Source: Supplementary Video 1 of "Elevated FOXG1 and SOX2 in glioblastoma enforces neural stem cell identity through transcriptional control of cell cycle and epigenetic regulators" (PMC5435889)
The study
The authors ask what high levels of the transcription factors FOXG1 and SOX2 do in neural stem cells, in astrocytes made from them and in glioblastoma stem cells. They use doxycycline (Dox)-inducible transgenes, gene deletion and sequencing.

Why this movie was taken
It is the time-lapse part of a culture assay. FS3 cells are a clonal line of adult mouse neural stem cells carrying a Dox-inducible cassette for human V5-tagged FOXG1 and SOX2. They are plated at clonal density (10 cells per square millimetre in the assay) and treated with BMP, which is used to induce astrocyte differentiation (10 ng/mL BMP4 for 24 h in the assay), then given growth factors (EGF/FGF-2) plus Dox. Single greyscale transmitted-light view, no fluorescent marker. 1 s of movie is 12 h; a day and time clock is printed in later frames, but what its zero marks is not stated. Scale bar labelled 200, probably µm.

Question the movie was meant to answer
How do BMP-treated cells behave over time, in shape, movement and number, once growth factors and Dox are supplied?

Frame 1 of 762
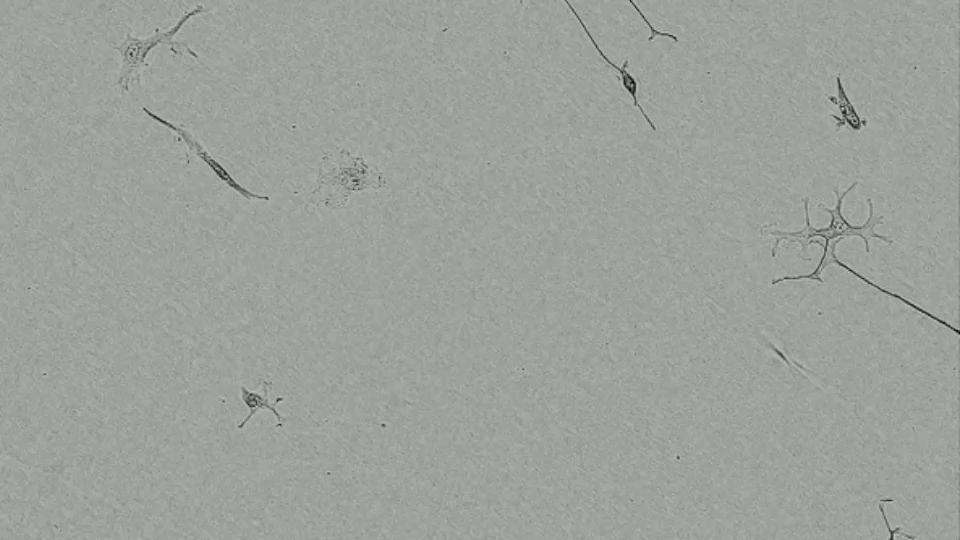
These are adult mouse neural stem cells, which EGF and FGF-2 normally keep cycling as slender, motile cells. BMP4 opposes that state: through SMAD1/5/8 signalling it is known to slow or stop division, induce Id genes and drive the cells toward GFAP-positive astrocytes, which tend to be flatter or star-shaped. In FS3 cells, Dox switches on extra FOXG1 and SOX2, two transcription factors of the neural stem cell programme. The experiment asks whether BMP-treated cells given growth factors and Dox stay differentiated and non-dividing or resume stem-like behaviour. Clonal density removes most neighbour contact, so any colony could be traced to its founders.

At the start the cells are few and mostly isolated, with no colonies and no obvious rounded mitotic cell. Their shapes are mixed. One cell has many branched arms and is met by a very long process that runs in from outside the field, so it may belong to another cell. Another lies so thin and flat that little more than its granular centre shows, and others are narrow and bipolar or small with short processes. The branched and flattened cells fit a BMP response, while the spindles look more progenitor-like, but shape alone cannot establish identity. One frame cannot show cell-cycle arrest, and without a clock or marker I cannot tell whether Dox has been added yet.

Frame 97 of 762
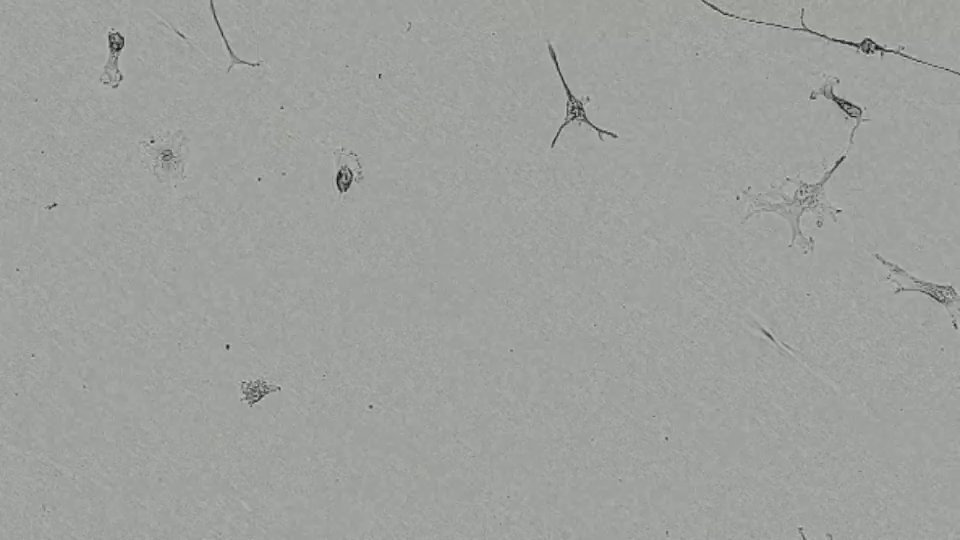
The cells are behaving as two groups, with no division evident. Several resident cells lose their long processes and stay near where they began. The spindle in the upper left shortens and flattens until little but its centre shows, and the small lower-left cell spreads into a granular patch. The formerly flat cell between them does the reverse, drawing into a dense body with a thin fringe. It remains compact without a daughter appearing, so prolonged rounding or poor attachment is likelier than mitosis.

Slender cells with long processes remain motile. One has newly entered from the upper edge, so its arrival is probably migration rather than proliferation. The bipolar cell that owns the long process beside the branched cell slides in until the two touch, then backs off, shortens that process and probably becomes the flattened cell at the right edge. The branched cell itself keeps remodelling its arms and touching its small neighbour.

The settled cells fit BMP-driven differentiation taking hold, probably with adhesion and actin changes, but arrest and astrocyte identity are unproven without markers.

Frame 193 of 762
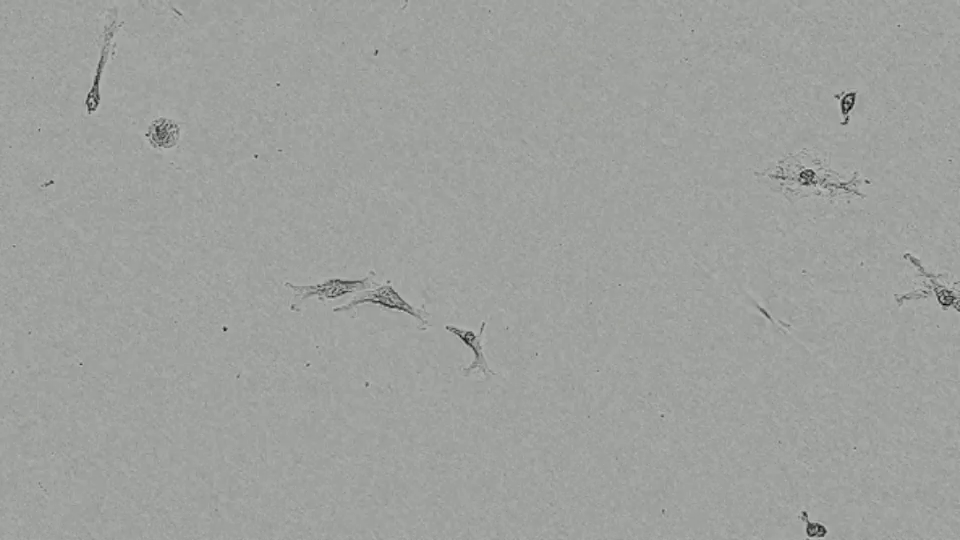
One settled cell now re-enters the cycle. The dense cell with the thin fringe, flat at the start, regains arms and starts to travel. The granular lower-left cell meanwhile condenses, becomes triangular, then stretches into a bipolar spindle and migrates. About 51 h into the movie, two small dark spheres touch each other on the spindle's long process, and the dense cell is missing from its own place, so it has very probably moved there, rounded up and divided. By the next hour the pair has respread, and the two daughters and the spindle then migrate together, touching through processes.

This re-polarisation needs rebuilt adhesions and actin protrusions, and the mitosis shows that BMP did not lock this cell out of the cycle. It weakens my earlier reading of two groups and of differentiation taking hold.

The round flat cell and the branched cell by the right side stay put without multiplying, so the response is uneven. The three-armed and long bipolar cells near the top have left the field, so cell loss from view is not death. Growth factors could explain the renewed movement and division, with or without Dox-induced FOXG1 and SOX2; without a control I cannot separate these.

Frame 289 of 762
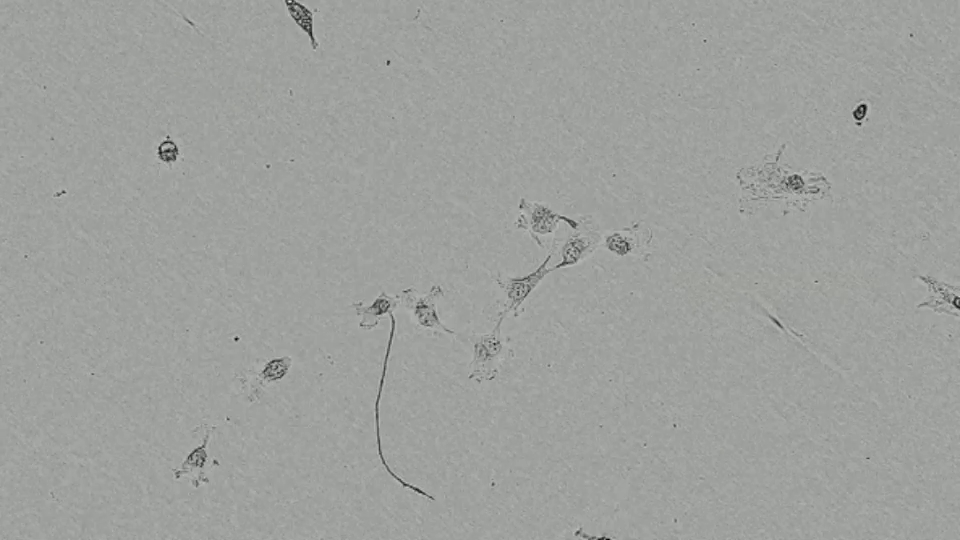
The progeny of the first division are now cycling, apparently returning to a stem-like state. The spindle that had kept them company migrates away downward, and the two daughters become four 14 to 17 h after their birth, with no other cell near enough to account for the extra pair. The four become five and then about eight over the next 18 h. Late in that rise one cell of the group is a sphere crossed by a dark bar, as expected of chromosomes at metaphase, and an hour later another is rounded. Eight cells from one mother about 35 h after her division means cycles of well under a day.

The cells still migrate while they multiply, clustering, touching through thin processes and then dispersing with small lamellae. The cell with the very long trailing process came from below and is not clearly kin.

The cycle is not restarting everywhere. The branched cell on the right keeps remodelling its arms but stays single, and the round flat cell contracts into a compact body without daughters. Growth-factor signalling, probably with FOXG1 and SOX2 if Dox is acting, could drive this, but how fully these cells had arrested after BMP is not shown.

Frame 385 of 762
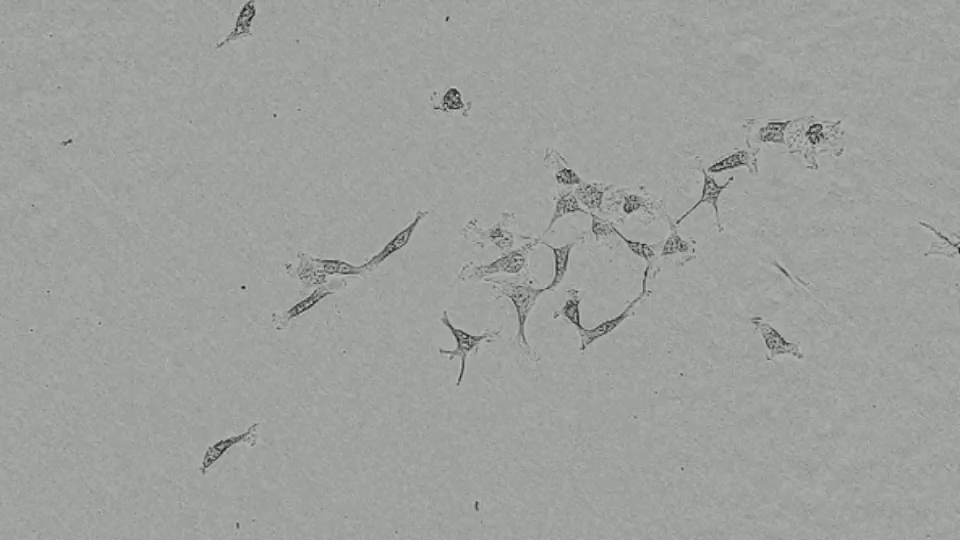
The central group keeps proliferating through further rounds. Two of its cells draw in their processes and become dense spheres, one with a dark central figure, fitting mitotic rounding, and shortly afterwards more spread cells occupy the same area. Later a tight pair of small round cells appears at the group's lower edge, as expected of new daughters, and near the end a cell in the group holds two curved dark plates facing each other, as expected when sister chromosomes have just been pulled apart. The group grows from about eight cells to roughly twenty. A few incoming migrants, including the cell with the very long process, probably contribute, so not every member need be kin.

Division alternates with movement: cells respread, regain processes, link into chains and sometimes leave, so this is a loose, motile colony. That fits EGF/FGF-driven progenitor behaviour, perhaps helped by FOXG1 and SOX2.

The compact upper-left cell probably re-elongates into a migrating spindle, so its contraction was not terminal. The branched cell on the right stays single through most of the interval; the cell now beside it probably arrived along the colony's chain, though a division is not excluded.

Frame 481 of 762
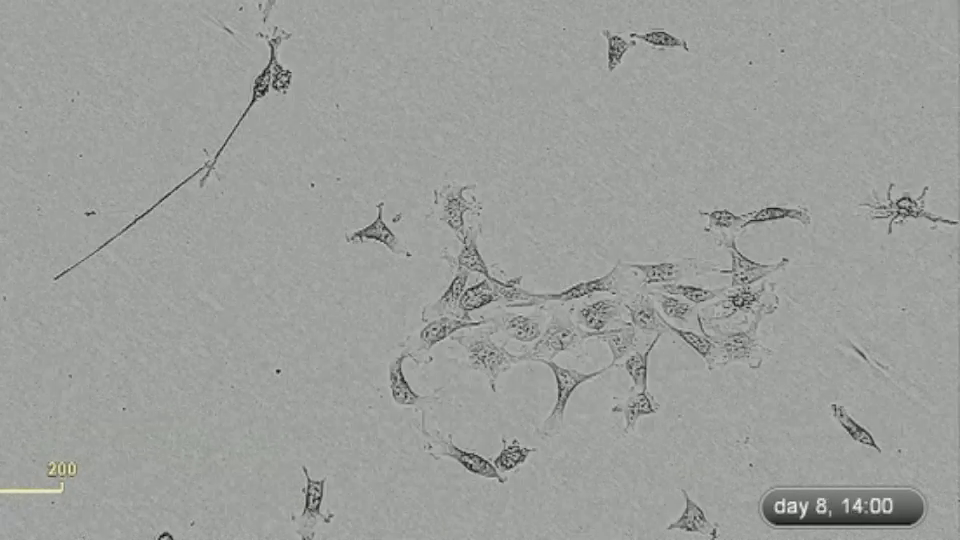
The colony keeps adding cells while its members move together, and several divisions can be seen directly. On the printed clock, which appears part-way through, this interval is about 32 h, during which the central group grows from about twenty to the mid-twenties or slightly more, with more cells around it. Departures and arrivals blur the rate. Small dark daughter spheres appear within the group while an isolated cell away from it forms a dumbbell of two joined spheres. At 6:00 on day 8 a cell at the group's margin is pinched at its waist with a dark plate at each end, and at 10:00 two daughters lie face to face inside it.

Within hours the cells rearrange from a chain to an open ring to a patch of broad, flattened cells edged by stretched ones. They are probably balancing cell contact against traction, and spindles still occur outside the patch. Flattening alone does not show renewed differentiation.

The response remains uneven. One round cell at upper left, holding clear vesicles, persists for about a day without daughters, too long for ordinary mitosis, until a many-armed migrant trailing a very long process reaches it. A many-armed cell on the right is also single by the end. Renewed growth therefore coexists with apparently non-dividing cells; FOXG1/SOX2's contribution cannot be isolated here.

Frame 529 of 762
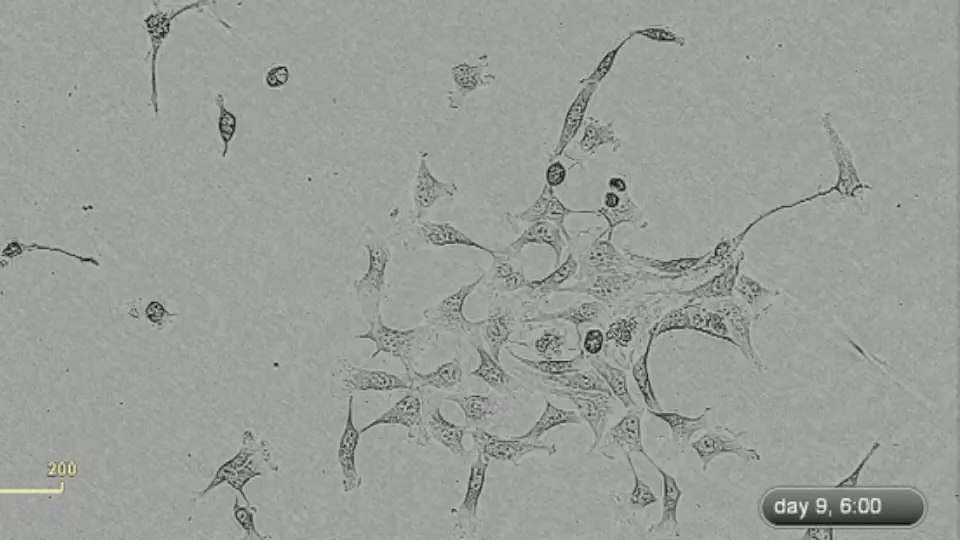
The colony is cycling vigorously, with divisions at many sites. Over the 16 h on the clock, it grows from the mid-twenties to roughly 45 cells, close to a doubling, although migrants still join and leave. By 17:00 a daughter pair lies beside a sphere with a dark central figure, and at 19:00 four cells around the group are dense spheres. About 3 h later a tight pair of small round cells lies within it, and both the spheres and this pair give way to spread cells by the next views, as expected when daughters flatten. At the end there is another pair at the upper edge and two more rounded cells.

The round cell at upper left behaves differently: it outlasts its visitor's departure and stays compact for another 11 h or so, so it is probably dying or poorly attached.

Daughters keep spreading outward while touching neighbours, and spindles chain out above the colony. Sustained EGF/FGF signalling, probably with FOXG1 and SOX2, would fit this progenitor-like expansion, but prior BMP arrest remains unproven.

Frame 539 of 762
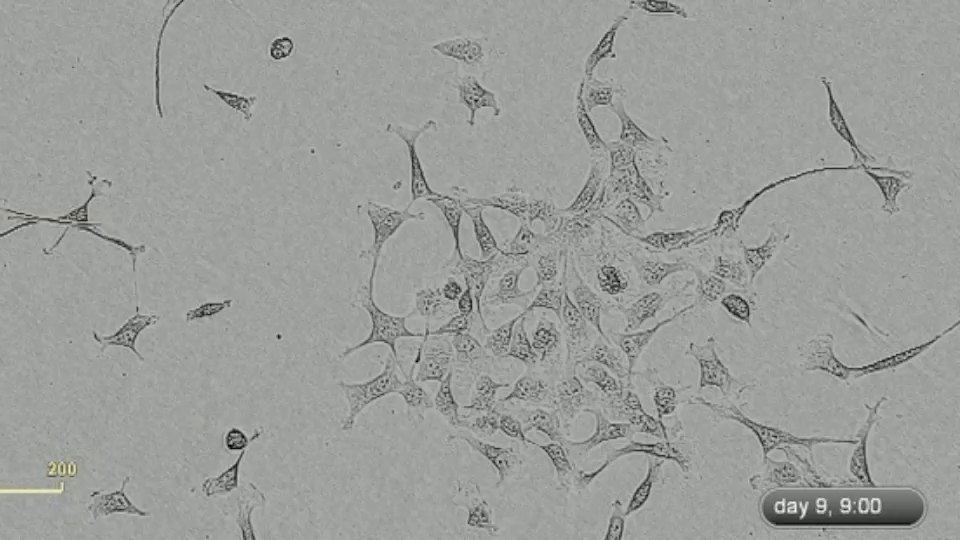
Cycling is not confined to the colony, and here one division can be followed almost completely. Over 3 h on the clock, the isolated spindle at upper left rounds into a dense sphere, then gives way to two cells joined by a thin thread, probably the last cytoplasmic bridge, and finally to two spindles moving apart. It shows every step from rounding to separation in a cell without close neighbours. The cell at the end of the colony's long process probably divides too: a tight round pair appears there and respreads as two cells.

Within the colony, rounded pairs appear at different places at each view and flatten within an hour or two, so division is asynchronous. The colony now holds over 50 cells in a denser, still mobile sheet.

The round cell at upper left stays compact, and two broad, thin cells with dark granular centres persist mid-colony without dividing. Their state is unknown, so the population remains mixed.

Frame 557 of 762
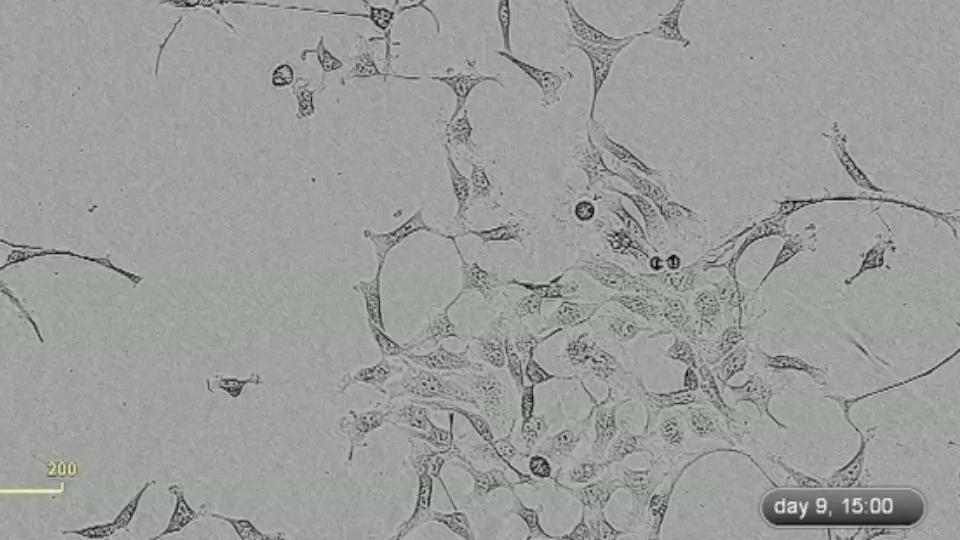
The population keeps cycling at a high rate, and several stages of division now show at once. By 15:00 the colony's upper part holds a round cell with a dark central figure, probably condensed chromosomes in mitosis, beside two touching spheres that look like daughters just after cleavage, and another dense sphere sits lower down. Earlier, the armed cell left of the colony gave way to a tight round pair and then, within an hour, to two spread cells, another division without close neighbours. Membership rises to roughly 60, though migrants and cells leaving view blur the count.

Growth does not lock the cells together. They open and close gaps within hours, form a new chain toward the upper left and line up along the long curved process.

The upper-left round cell remains undivided despite visitors. Neither of the two colony cells with dark granular centres visibly divides; the larger is carried or migrates upward and narrows. They may be multinucleate or vacuolated, but this cannot be resolved.

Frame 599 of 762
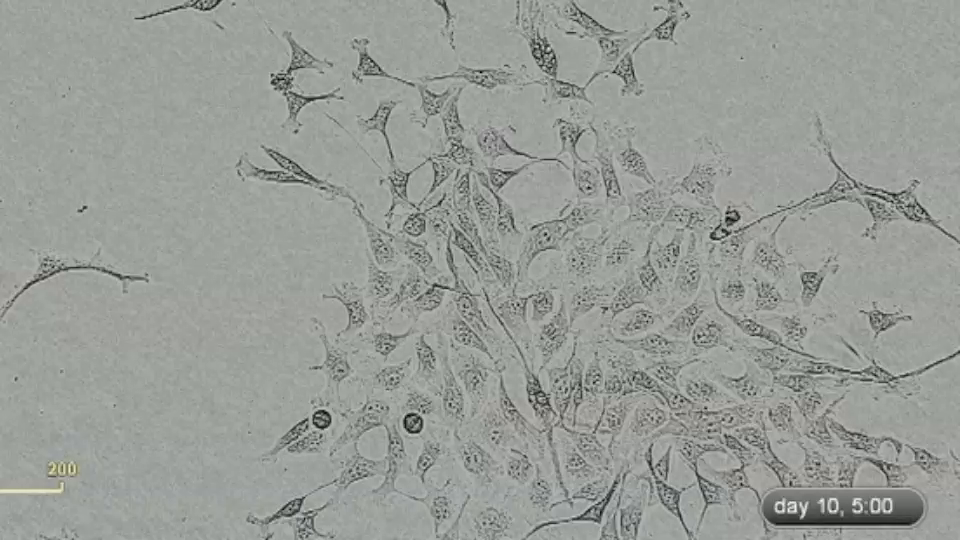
The colony is still expanding exponentially in character, with crowding not yet visibly slowing the cycle. Over 14 h on the clock it grows from about 60 to roughly 100 cells, an approximate count because neighbours now touch and migrants join. Dense spheres and tight daughter pairs appear at different sites in most views, and some spheres hold a dark bar that fits chromosomes at metaphase. Spheres at one time are gone by the next, 2 to 3 h later, as expected of brief mitotic rounding.

New cells spread into the gaps, producing a denser sheet whose edge still sends out armed cells and spindles. A compact cell with very long processes comes from above, docks at the colony's upper edge and apparently threads inward as a dark spindle, though a pair forming at its docking site could instead be its daughters.

Not all cells cycle: one dark granular cell moves to the upper edge undivided, and the long-lived round cell becomes an irregular clump between two armed cells, probably dying. EGF/FGF-2 plus FOXG1/SOX2 fits, but their shares remain inseparable.

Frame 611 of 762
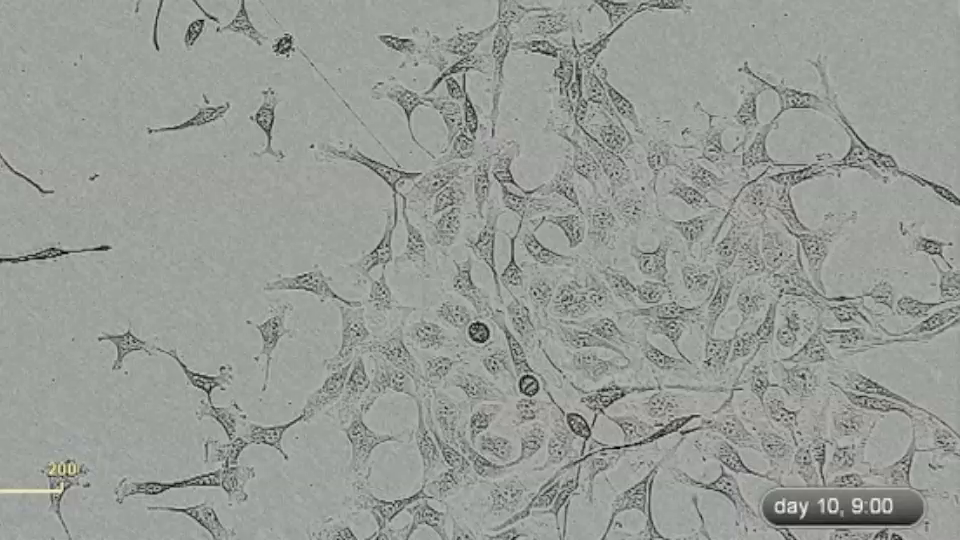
The colony is still cycling fast, and the hourly clock shows how brief each mitosis is. The two spheres at the lower-left margin at 5:00, each crossed by a dark bar fitting metaphase chromosomes, are gone by 6:00 with only spread cells there. That tightens the 2–3 h limit I gave earlier to roughly an hour for rounding to respreading, at least for these cells. Other sites take over in turn: a tight pair mid-colony at 6:00, pairs at the right and lower-left at 7:00, several spheres at 8:00, and two fresh spheres in the core at 9:00, one with a bar. Division in the crowded centre argues against strong contact inhibition so far.

The edge is dispersing: armed cells string out from the lower left and spindles separate above, so cell gain is partly spent on outward migration. The long-lived clump stays undivided, now on a thin thread, probably debris or a dying cell towed by neighbours. Four hours add too few cells to count reliably.

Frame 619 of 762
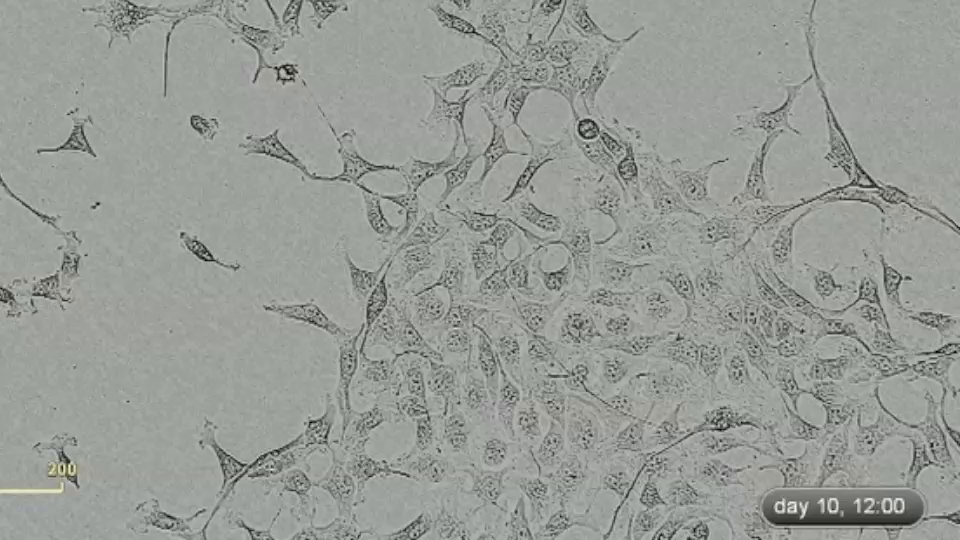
The colony keeps cycling, and its mitotic count fits its growth. The two mid-colony spheres have gone by 10:00, replaced by rounded cells at the lower edge and on the right-hand chain, then by others at 11:00 and one or two at the upper edge at 12:00. Most neighbours are in interphase, spread out with oval nuclei holding dark spots, probably nucleoli or mouse chromocentres. With rounding lasting about an hour or less, a few spheres among roughly 100 cells is what a population doubling in under a day should show.

Migration is just as active. The lower-left chain bows outward, then breaks by 11:00, and armed cells probably from it gather at the left by 12:00. On the right, cells extend across an open gap, but contact stays partial and unstable.

Two ragged dark clumps at 11:00 may be blebbing daughters or dying cells; neither persists. The old upper-left clump and a granular mid-colony cell remain undivided.

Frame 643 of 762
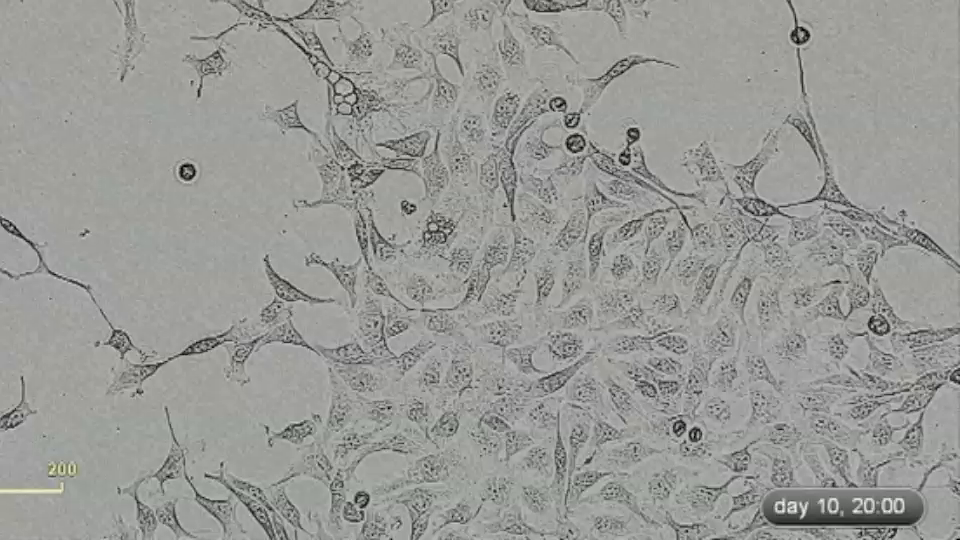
The colony is entering a richer spell of division while its sheet closes up. Only one or two cells are rounded from 12:00 to 14:00, but several sites divide from 16:00, and by 20:00 about eight hold spheres or daughter pairs, including a dumbbell still joined at its waist near the upper edge. Chance clustering of cycles or earlier shared divisions could explain this without a change in signalling. On the right-hand strand, a pair and a sphere at 17:00 are replaced by elongated cells by 18:00, so dividing cells feed the migrating chains. The lone migrant at left also rounds up, probably entering mitosis.

Daughters and spreading cells shrink the gaps in the core and on the right, with division continuing in the crowded areas.

One granular cell travels from the upper edge back into the colony undivided and now shows clear vesicles, as does a cell on the upper-left strand. This favours vacuolation over my multinucleate alternative, perhaps from stress or heavy fluid uptake.

